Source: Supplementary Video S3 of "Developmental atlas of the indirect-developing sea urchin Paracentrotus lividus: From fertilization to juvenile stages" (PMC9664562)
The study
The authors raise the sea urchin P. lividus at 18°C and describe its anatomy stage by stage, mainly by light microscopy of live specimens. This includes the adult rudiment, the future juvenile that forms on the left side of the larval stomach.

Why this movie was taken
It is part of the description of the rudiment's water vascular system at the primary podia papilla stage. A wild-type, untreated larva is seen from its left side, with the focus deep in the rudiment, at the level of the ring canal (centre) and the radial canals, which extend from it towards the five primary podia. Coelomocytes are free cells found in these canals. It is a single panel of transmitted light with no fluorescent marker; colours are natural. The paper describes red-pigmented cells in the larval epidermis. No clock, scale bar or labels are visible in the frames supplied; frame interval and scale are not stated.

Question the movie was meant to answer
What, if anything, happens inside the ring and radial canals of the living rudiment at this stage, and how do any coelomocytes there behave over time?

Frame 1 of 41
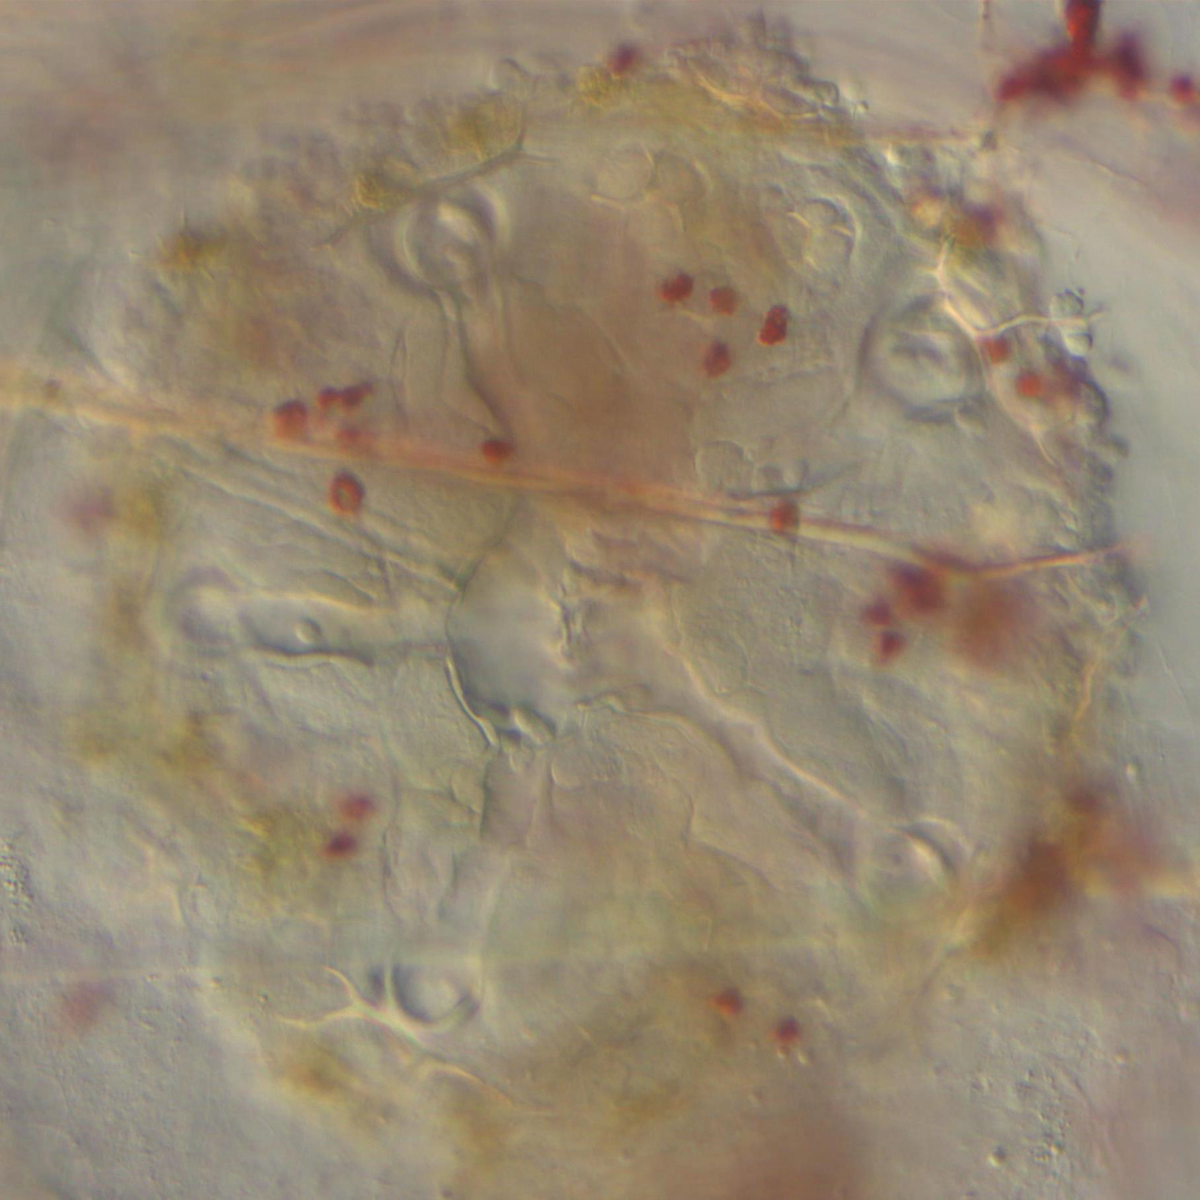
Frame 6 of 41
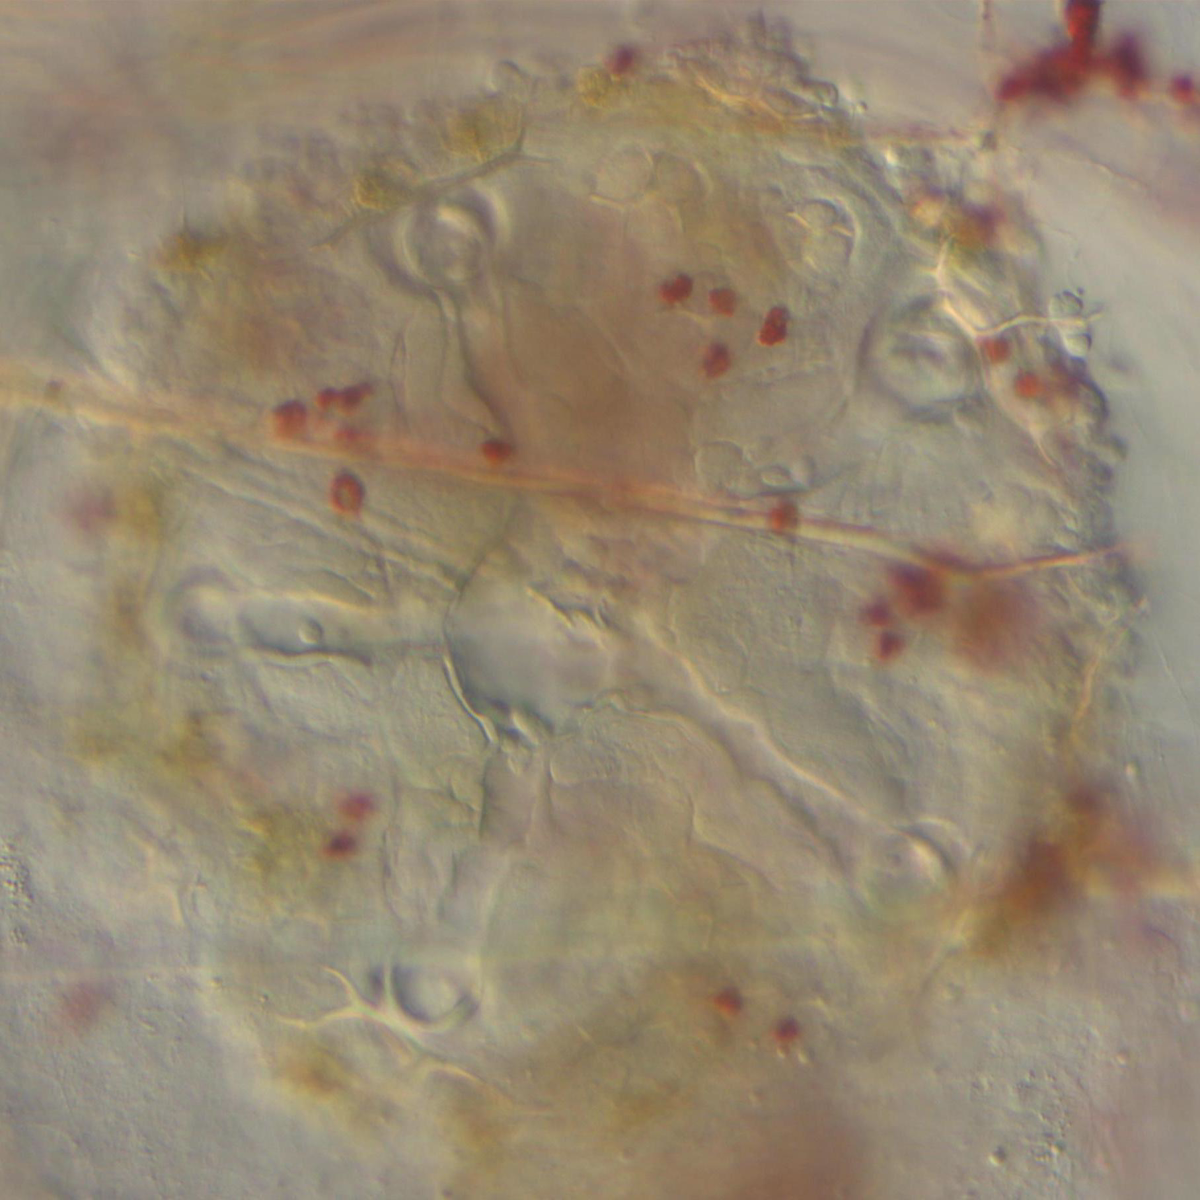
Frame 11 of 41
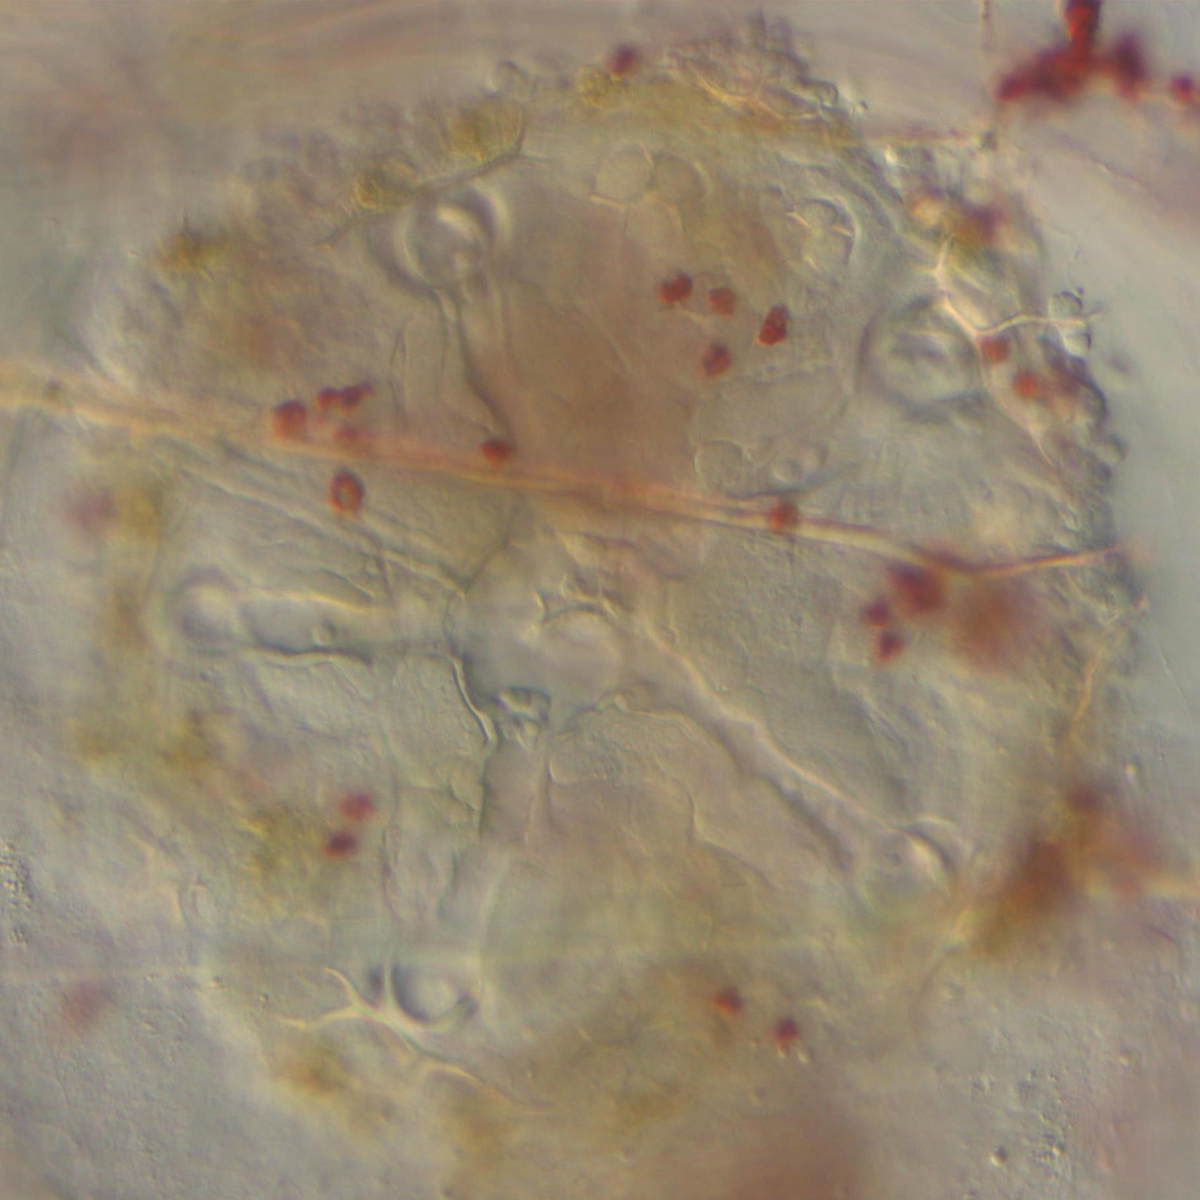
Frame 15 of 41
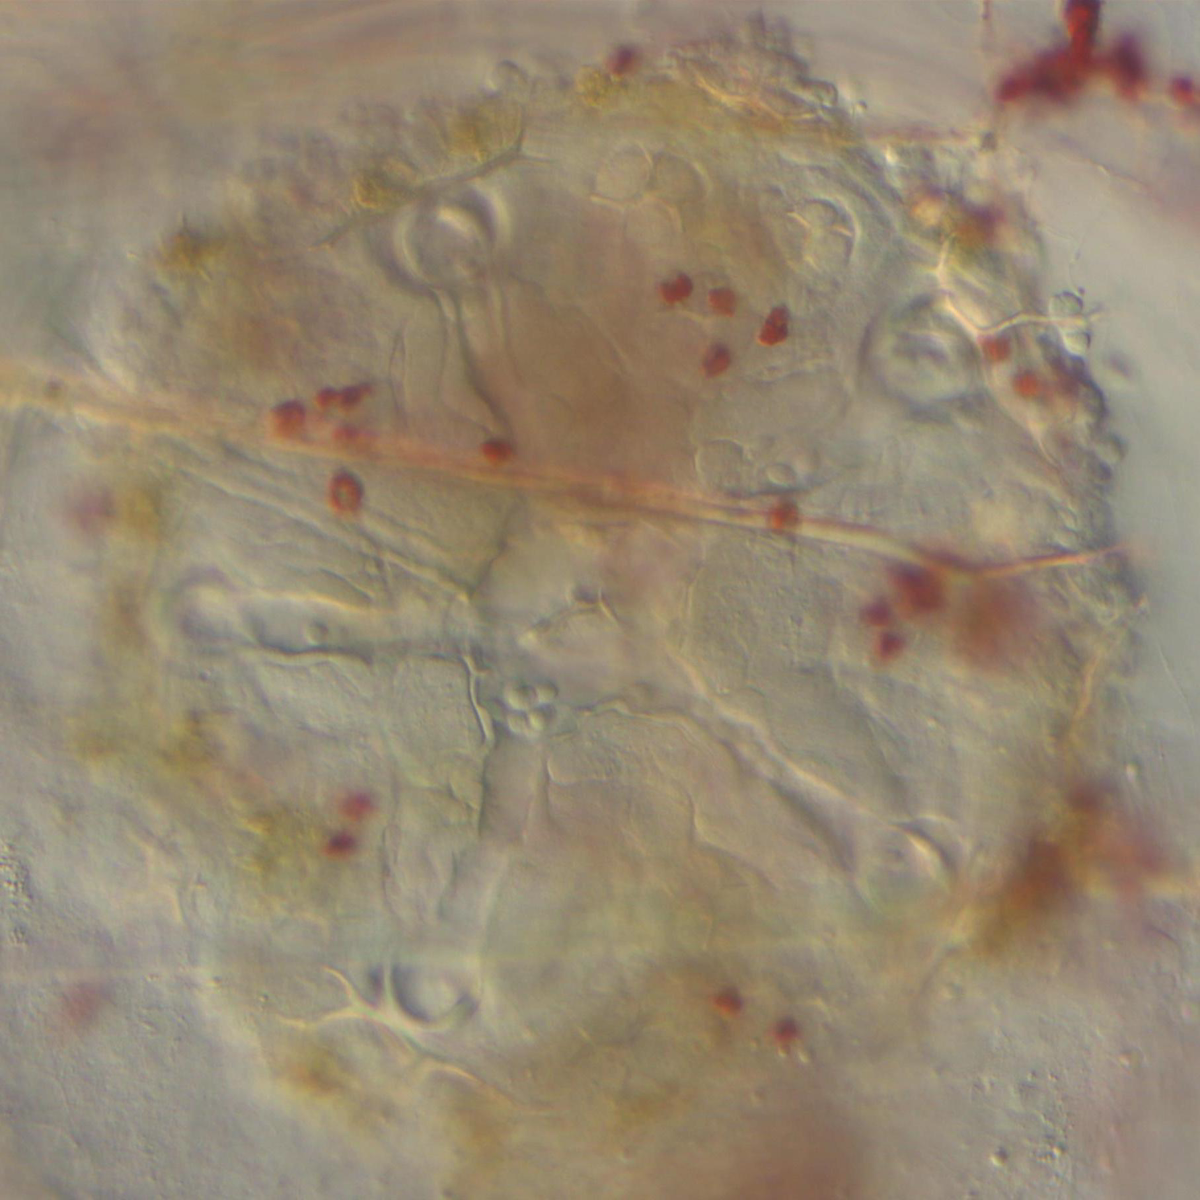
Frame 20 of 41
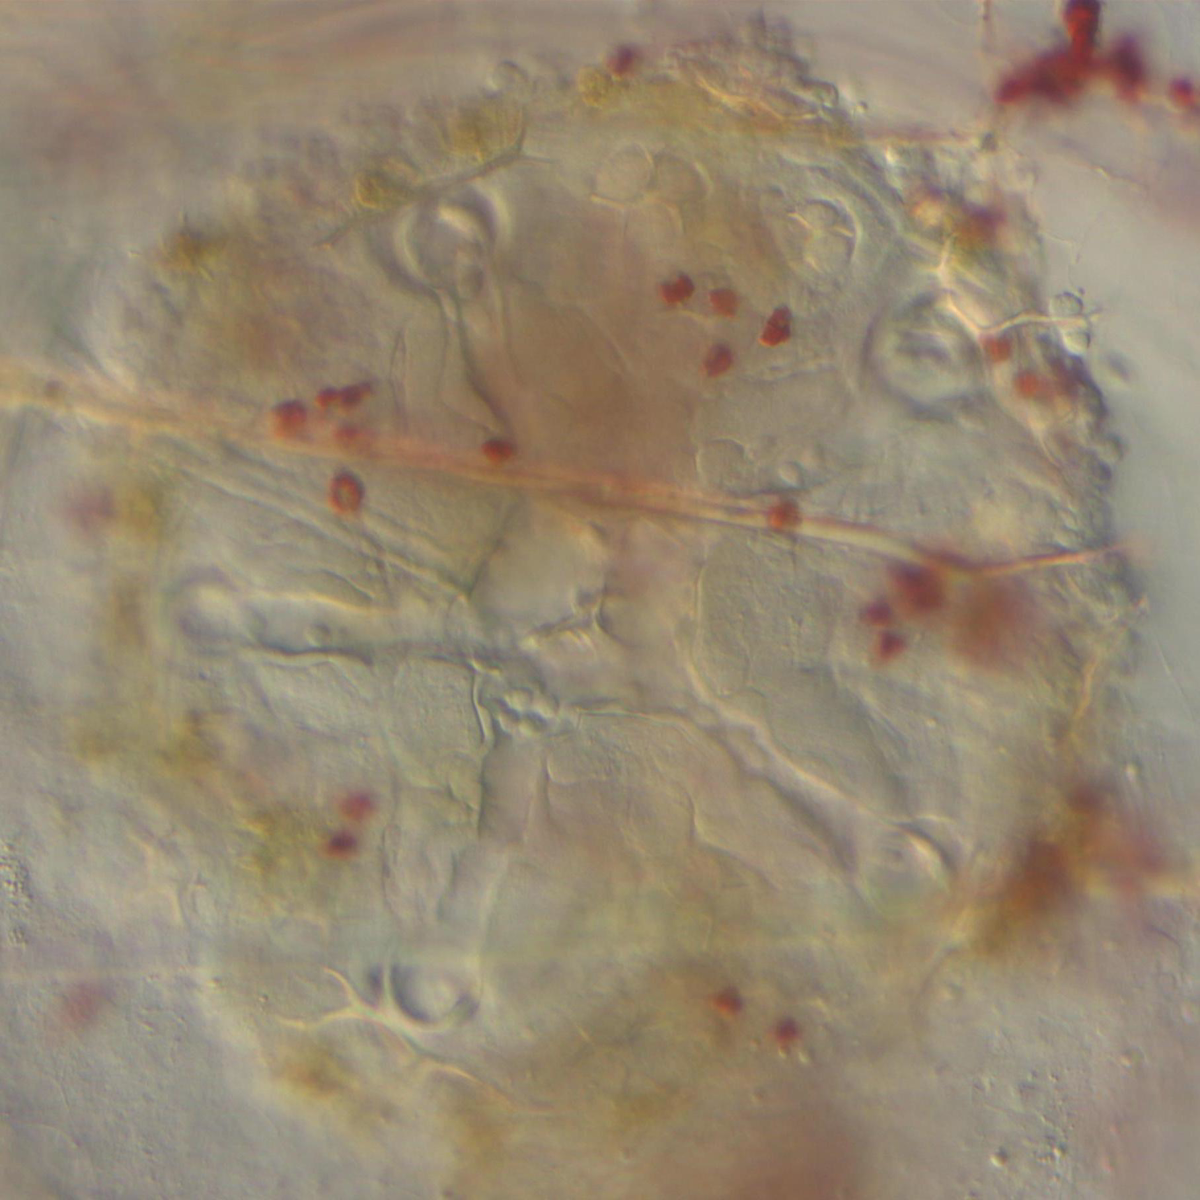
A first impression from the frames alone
An anchored cell repeatedly switches between arched, branched, star and forked shapes without leaving its site. Frames: a refractile body forms a T or ragged edge (1-4), an arch with points (9-11), a tapered ridge (13-17), a branched knob with an arm (19-23), a star (26-30), a bent body (33-35) and a forked body (36-41). The tissue around it changes far less. Inference: a phagocyte-like coelomocyte is probing with actin-supported projections inside the rudiment's ring canal. This would be immune-type or clearance behaviour before metamorphosis, and it differs from the cells that ride the flow.

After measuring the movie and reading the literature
One pointed body changes shape in urchin ring
In one movie of one sea urchin larva, a pointed body in the water ring of the future juvenile stays near one spot while it bends, stretches and branches, but the movie cannot show whether it is an immune-type cell or a fold of the ring's lining, or whether it moves by itself.

Three things decide this finding: whether the body is one cell, whether it is attached, and whether it moves by itself. None can be tested here. There is one structure in one larva, one focal plane, no label, and no stated frame interval.

What is seen is real. The ring canal feeds sea water to the five primary podia. Near its centre a sharp, pointed body is visible in 41 of 41 frames. It passes from a T to an arch, a thin ridge, a branched form, a star and a fork. Its image correlation with frame 1 drops to 0.05 by frame 20, while tissue outside the ring stays at 0.90 or above. Whole-field focus is steady, although local contrast falls in the ridge phase. It stays within about 29 pixels, roughly 7 um using the bar of Figure 12N.

Two parts of the first description are too strong. The shapes form one series and the first is never recovered. The interior of the ring is also active: loose cells move faster than the body (2.04 against 1.45 px/frame), and the left wall indents by about 22 pixels and partly recovers.

I first favoured a fold of the canal lining, because in frames 5-10 a sharp edge follows a smooth bulge through about 90 degrees. I tested that continuity. The far margin of the bulge is below the noise level, and the arc that leaves the body in frames 20-25 fades out before it meets a wall. The outline is separate in 37 of 41 frames at the lowest threshold. A later-stage figure shows refractile bodies lying along the ring canal. A spread coelomocyte-like cell is now narrowly ahead, at 42% against 38% for a fold, 12% for an aggregate and 8% for focus. This is close to undecided: out-of-focus membrane would also fade, and no nucleus is visible.

Cause is open. Changes in the body do not follow the wall (r=0.18, p=0.21) or the clump (r=0.16, p=0.18), and correlate best with whole-tissue jerks (r=0.34, p=0.051). The motion test does not discriminate.

The authors describe coelomocytes carried back and forth and label only the round clump; a similar jagged edge is visible but unlabelled in Figure 12N. Videos 2 and 4 do not show this plane. The nearest opened work shows adult P. lividus phagocytes taking petaloid and filopodial forms in a dish. What would be new is only the place. A z-stack series with nuclear and membrane labels and a known frame interval would settle it.

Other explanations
1. Thin fold, flap or strand of ring lining bent by pulsing fluid, about 38%. For: smooth 90-degree rim in frames 5-10 and an attached arc in 20-25; the ring wall indents and recovers in the same movie; the paper describes pumping. Against: continuity to the wall not found above noise (a weak negative, since out-of-focus membrane would also fade); step changes do not follow the left wall (r=0.18, p=0.21), clump (0.16, p=0.18), upper rim (0.28, p=0.10) or floor (-0.13, p=0.67); wall position against object contrast r=-0.53, p=0.125, about one cycle.
2. Aggregate or strand of several coelomocytes, about 12%. For: a clump of round cells is about 60 px away and rearranges. Against: no round subunits seen.
3. Local tilt or z movement of an otherwise static edge, about 8%. For: single plane, contrast falls in the ridge phase, and steps correlate best with whole-tissue jerks (r=0.34, p=0.051). Against: points stay sharp while moving.
Affine motion test: object 16% explained by surroundings, free cell 13%, clump 24%, radial canal 26%, left wall 58%. It does not separate cell from lining.

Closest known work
Nearest opened: PMC6451355, adult P. lividus phagocytes ex vivo, petaloid and filopodial forms, transition between them, long processes. Same species and similar outlines; differs in being adult cells in a dish. What is left as new: one such body, if it is a cell, seen changing shape in the ring canal of a living rudiment.
PMC9664562 (source, opened): same movie; reports flow-carried coelomocytes only.
PMC4055376 (opened by keyword): S. purpuratus rudiment staging; keyword hits only in its reference list.
Not opened, abstract only: PMC5457134 (larval immune response and Metchnikoff's phagocytes), PMC9471872 (adult coelomocyte types), PMC12769602 (spongy bodies as outgrowths of the water ring).

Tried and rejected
My earlier lead, continuity with the ring lining, was tested and not supported; I lowered it from 50% to 38%. Whole-field drift: the pigment region moved 0.5 px or less at most sampled frames (one 2.1), but regions with canals moved more (left podium 2 px, lower region 3 px, right canal 7.6 px), so the tissue as a whole is not still. Whole-field refocus: not supported. Affine passive/active test: not informative. Connected-component isolation: favours a separate body (37 of 41 frames) but depends on threshold and breaks up weak edges. Pointed bodies in Video 4 appear to lie outside the podial canal; not counted as repeats.

